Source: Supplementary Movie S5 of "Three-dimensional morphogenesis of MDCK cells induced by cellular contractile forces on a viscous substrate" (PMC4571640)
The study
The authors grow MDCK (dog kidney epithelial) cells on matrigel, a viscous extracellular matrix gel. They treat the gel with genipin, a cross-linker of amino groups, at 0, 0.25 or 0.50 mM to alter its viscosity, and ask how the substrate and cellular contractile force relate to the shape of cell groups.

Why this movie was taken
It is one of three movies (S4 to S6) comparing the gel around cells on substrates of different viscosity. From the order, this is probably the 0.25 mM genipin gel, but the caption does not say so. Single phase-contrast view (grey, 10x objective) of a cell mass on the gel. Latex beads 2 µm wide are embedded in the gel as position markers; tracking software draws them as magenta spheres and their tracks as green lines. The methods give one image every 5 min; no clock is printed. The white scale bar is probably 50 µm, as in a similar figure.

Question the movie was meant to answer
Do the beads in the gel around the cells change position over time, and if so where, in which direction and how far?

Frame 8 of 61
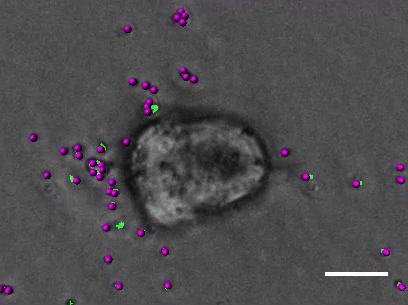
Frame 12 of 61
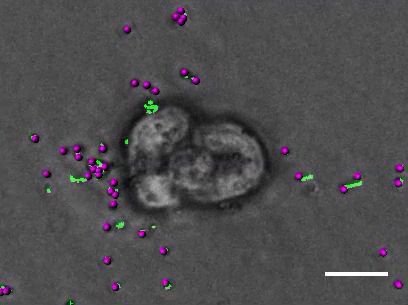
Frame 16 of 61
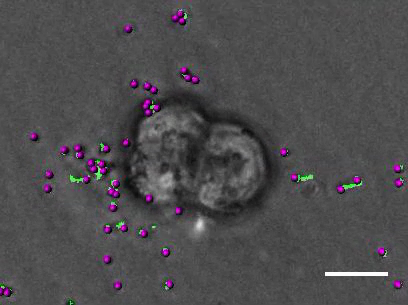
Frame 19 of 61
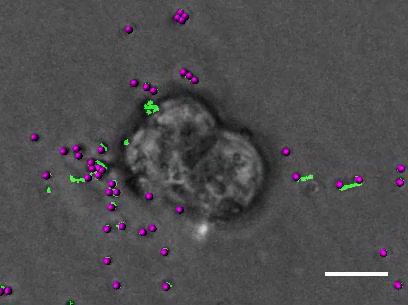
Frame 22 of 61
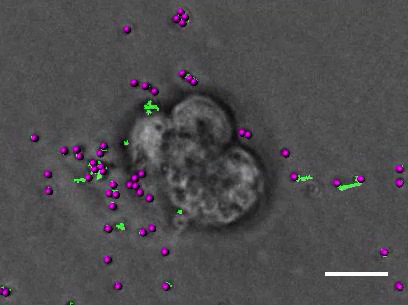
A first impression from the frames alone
Two beads that start at almost the same spot part company: one is hauled about 75 µm, the other stays. Seen: one marker sits here at first. Around frames 9-14 it resolves into two. One moves toward the cells for the rest of the movie, while the other stays within a few µm of the original spot to frame 61. The notes call the second marker 'the bead behind' but do not say it began superposed on the mobile bead. Inference: gel at one lateral position cannot move both 75 µm and nearly 0 µm, so the beads were at different depths (strong vertical shear), or one bead was pulled off its partner or slid along the surface. The longest track may therefore not report bulk gel flow, which is the quantity the movie was taken to show.

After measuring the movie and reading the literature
Neighbouring gel beads part: one hauled, one stays
In one movie, probably of gel treated with 0.25 mM genipin, one bead is pulled at least 50 µm towards the cells while a marker 3-5 µm from its starting point stays put, so its long track does not show how the gel beside it moved.

What cannot be tested comes first. This is a single phase-contrast view, so bead depth is unknown, and 7 µm spheres drawn by the software hide the raw beads. The cause of the parting is therefore inferred.

If two beads sit side by side in a gel and only one travels, its track does not measure the gel around it. The first reader reported such a pair, and one pair in this one movie does part. One marker sits right of the cells in frames 1-8; a second appears touching it in frame 9 and they separate in frame 10. The new one then holds its place in 51 of 53 frames. The other moves to the cells in two bursts. About 51 µm is firm, 62 µm likely, and the quoted 75 µm unsecured, since markers crowd and merge late. They were not superposed: 3-5 µm separates the resting site from the first marker. A dark crescent there in frames 1-7 hints at an early second bead, but four of twelve comparison beads have darker sectors, so late focusing remains open.

The wider point needs less of that pair. A phase-visible ring beside the path shifts by 1-2 px, and another bead travels 23 µm to end 12 µm from one that stays. Of 8 mover tracks with a neighbour within 20 µm, 6 share under 30% of their motion with it; in S4, probably untreated, 6 of 31 do. S6 has no movers. Against this, 10 of 13 close pairs here do not diverge, mostly because little moves, and 4 of 24 in S4 do.

Smooth shear between depths could explain the parting. The bursts, and the far bead moving five times farther than one nearer the cells in frames 28-41, lean to a film, strand or protrusion reeling in a few beads. Ragged laminin around a 0.25 mM colony fits (Fig 2b), but untreated gel looks ragged too (Fig 4a), so it cannot decide. Bulk viscosity at 0.25 mM did not differ significantly from untreated (Fig 1d).

The passages read cite S4-S6 only for deformation falling with viscosity. All six figures were viewed; the supplementary figures could not be opened. The nearest paper opened, PMC6834294, already shows contractile cells tearing and plastically remodelling Matrigel. What is left is one movie's example and a caution for reading its longest tracks. Confocal stacks with labelled laminin would settle the cause.

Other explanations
1. Smooth vertical shear, beads at different depths in continuous gel (35%). For: surface load on gel over glass should produce it; depth is unmeasured. Against: bursts, and the far bead outrunning the nearer one (which could itself be deeper).
2. Bead loose on the gel, or detached from a partner (10%). For: starts 3-5 µm from the other. Against: directed, with pauses.
3. Stationary marker is a false detection or came into focus at frame 9 (25%). For: no marker in frames 1-8; crescent evidence weak. Against: then detected in 51 of 53 frames. If true the pair claim weakens, but the ring and lower pair remain.
4. Identity swap (5% for the divergence; substantial for any length beyond frame 58). Two doubtful steps, frames 40 and 53.
5. Drift: rejected, about 1-3 px.

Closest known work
Nearest opened: PMC6834294 (passages): contractile cells, A431 epithelial included, tear and plastically remodel Matrigel with yield and holes. Same: Matrigel yields locally to contractile cells. Differs: patterning assay and model; no embedded bead pairs in the passages read.
PMC4571640 (source, opened): beads move to MDCK masses, less with genipin; no local decoupling in the passages read.
PMC3316584 (passages): 3D tracking of 'tightly embedded' beads in collagen; uses beads as strain nodes.
Not opened (abstract openings only): PMC9216574, large local displacements missed by tracking; PMC10605924 and PMC8394122, protrusions through basement membrane; PMC5668372, platelets reeling fibrin.
Left as new: in this one movie, a bead hauled past near-still neighbours on gel probably treated with 0.25 mM genipin.

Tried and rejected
Drift (1-3 px); repeated frames (none); exact superposition (rejected, 3-5 µm apart); 75 µm as a firm length (51 µm firm); dark crescent as proof of an early second bead (ordinary in size); visible strand (none resolved); cell-edge retraction timed with bursts (no clear link); laminin gaps as specific to 0.25 mM (also in Fig 4a and 4e); my earlier statement that no marker lay within 20 px for most of the path (wrong: 29 of 49 frames).

